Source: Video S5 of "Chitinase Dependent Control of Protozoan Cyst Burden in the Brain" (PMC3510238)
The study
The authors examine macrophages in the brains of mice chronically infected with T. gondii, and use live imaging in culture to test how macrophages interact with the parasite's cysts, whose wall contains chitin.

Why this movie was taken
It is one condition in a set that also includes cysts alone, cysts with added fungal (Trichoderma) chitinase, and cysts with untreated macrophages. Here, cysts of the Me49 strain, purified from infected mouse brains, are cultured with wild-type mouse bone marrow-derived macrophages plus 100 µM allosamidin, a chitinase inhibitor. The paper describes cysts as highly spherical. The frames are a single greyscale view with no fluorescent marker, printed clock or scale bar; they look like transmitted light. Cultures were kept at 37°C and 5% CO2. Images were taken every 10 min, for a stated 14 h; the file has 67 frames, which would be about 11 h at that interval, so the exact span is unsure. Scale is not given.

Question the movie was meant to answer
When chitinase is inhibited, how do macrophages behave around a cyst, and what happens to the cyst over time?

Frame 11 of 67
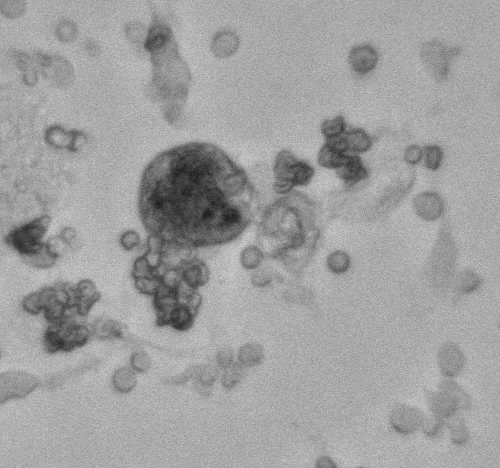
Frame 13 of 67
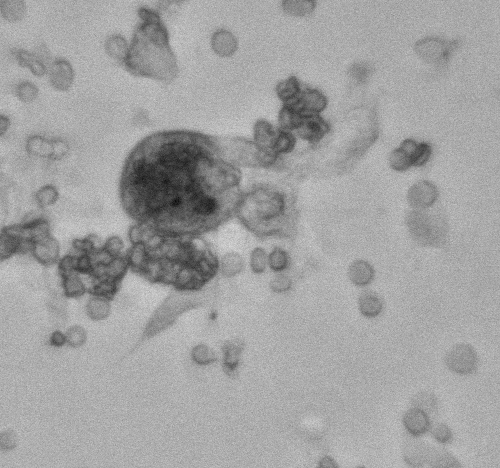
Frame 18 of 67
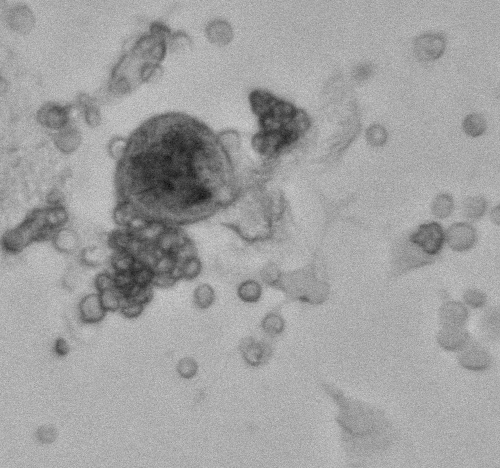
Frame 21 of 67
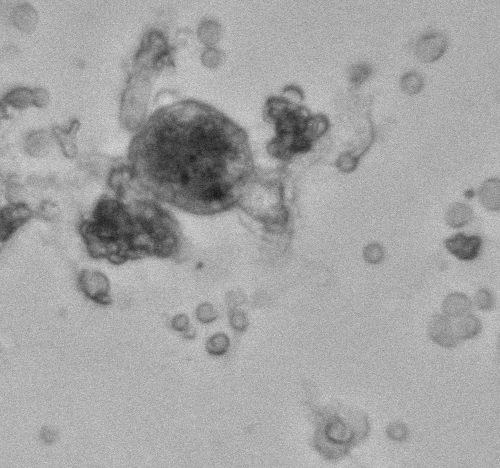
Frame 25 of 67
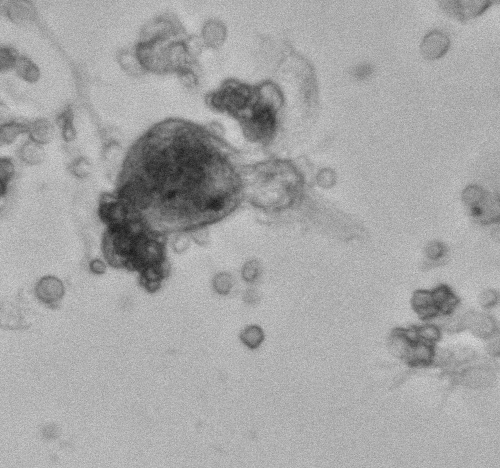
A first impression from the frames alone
The cyst behaves like an elastic shell under a long tug-of-war, first carried and then held nearly in place. Frames: the cyst is displaced during roughly the first 13 frames. Once contacts exist on several sides it stays near one place from about frame 17 to the end, while being drawn into wedges, beaks and peaks (frames 10, 25, 27, 44, 50) and rounding up again. Established knowledge: macrophages generate actomyosin traction, and the cyst wall has mechanical components besides the chitinase-sensitive glycan. Inference: opposing pulls balance, so force goes into straining the wall and not into transport. If so, macrophages may normally combine enzymatic softening with pulling, and allosamidin would leave the force but remove the softening.

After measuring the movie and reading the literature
Macrophages tug a parasite cyst without bursting it
In one filmed cyst, with the chitin-cutting enzyme blocked, macrophages cling on while the cyst is first moved, then jiggles in one spot and changes shape without visibly bursting, but the film does not show that its wall is elastic or that balanced pulls hold it.

Elasticity and balanced pulling could not be tested here, and the measurements bearing on them mostly went against them. One allosamidin cyst was filmed, with no force, myosin or wall label.

In the movie a dark cyst is joined by macrophages and clumps of small round cells and is not seen to burst. The first reader saw an elastic shell, carried and then held in a balanced tug-of-war.

The motion is partly right. Displacement grows with time in frames 2-16 (44 px at lag 12) and levels off near 17 px in frames 17-67. But the cyst is confined, not still: median steps are 9.3 px before and 10.3 px after. Frames 2-8 are mostly shared drift, since a bystander cell moves about 14 px the same way and the macrophage-free movie drifts similarly. Real transport is mainly frames 9-17, about 58 px.

Some shape change is real. Beaks are visible in at least seven frames, and in frame 10 dark contents enter the beak. The largest bump points to the long-lived right-hand macrophage in 15 of 17 frames from 17 to 33, but in only 10 of 31 from 34 to 66, near chance (window chosen afterwards). A separate contact correlation came out at -0.16, against the claim, though unvalidated. Departure from a circle rises from 0.028 to 0.04-0.06 of the radius, unevenly, and the radius from 52 to 57-61 px, without return. Summed absorbance is steady to about frame 25, as if the cyst flattened or swelled. The cyst without macrophages looks round and stays put, but its tracing failed, so that contrast is by eye.

Other readings remain. Late clear lobes with cells visible through them may be macrophages spread over the cyst; in the one fluorescent AMCase-null movie, green cells make the peaks around a nearly round red cyst. Adhesion and crowding could confine the cyst without balanced pulls. Activity elsewhere falls, but mainly later than the confinement.

The source paper already says that macrophages pull at the wall and go on doing so with allosamidin, and Fig 4D prints this cyst; Fig 5 was also viewed. Elasticity and force balance are not discussed in what I read. Macrophage force on fungal hyphae and soft particles, and mechanical strength of the cyst wall, are published.

The pulling is the paper's own finding. What is left is a drift-affected description of one cyst, of low interest. Stiffness tests, myosin inhibition and labelled z-stacks would decide.

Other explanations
1. Balanced tug-of-war on an elastic shell (first reader), about 15%. For: several contacts, confined position, short-lived beaks, 15 of 17 bumps toward one macrophage in frames 17-33. Against: no return to starting roundness or size, steps not smaller, contact correlation -0.16, 10 of 31 bumps in frames 34-66. No force measured; a viscous or pressurised shell or passive crowding would look alike.

2. Macrophage sheets or caps spread over a mostly round cyst make part of the late beaks and lobes, about 50% (can hold together with the others). For: clear lobe with cells visible through it in frames 46-67; in S11 green cells make the peaks around a nearly round red cyst (1 movie, by eye). Against: dark contents enter the beak in frame 10. Untested here for want of a label.

3. Shared field drift explains the early movement: about 85% for frames 2-8, about 10% for frames 9-17 (1 bystander cell, 1 speck, and S2).

4. Swelling, flattening or focus explains the size gain of about 22-33% in area from the first frames to frames 17-25. Steady summed absorbance fits swelling or flattening; focus contributes in frame 1. One plane cannot separate them.

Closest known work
PMC3510238 (opened; nearest): this same cyst; pulling persists under allosamidin without lysis. Left as new: only a tracked description of one cyst (confinement, size gain), with no mechanism.

PMC8053999 (opened, passages): macrophages fold and damage fungal hyphae using actin and myosin II (blebbistatin-sensitive). Same: macrophage force on a chitin-containing target. Differs: fungus, hyphae folded inside the cell.

PMC6946705 (opened, passages): macrophage-like cells deform soft hydrogel particles and tractions are computed. Differs: engineered targets.

PMC3873430 (opened, passages): CST1 mucin domain lets the cyst wall resist mechanical stress. Differs: no macrophages.

PMC11074326 (opened, passages): CST1 O-glycosylation and wall rigidity. Differs: no macrophages.

PMC11140023 (search result only): Toxoplasma chitinase-like protein and cyst burden.

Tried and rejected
Threshold segmentation merged cyst and clump; its aspect ratios were discarded. Polar-trace aspect ratios after frame 26 include clump and were replaced by circle fits outside that sector; later fits still include some upper-left lamella (peaks near -140 degrees). S2 tracing gave median aspect ratio 1.22, which would contradict 'round', but it locked on a shadowed edge or inner texture, and the S2 texture area also failed; S2 roundness therefore rests on images and template tracking, with no working shape number to compare with S5. The contact correlation came out against the claim and is unvalidated. Optical density assumes linear display. Two tug-of-war searches returned mostly irrelevant papers, so absence from print is weakly tested. Missing tests that cannot be run on these data: stiffness, myosin inhibition, separate wall and cell labels, z-stacks. S3, S8, S9 and S10 were not opened because the limit of five was reached.

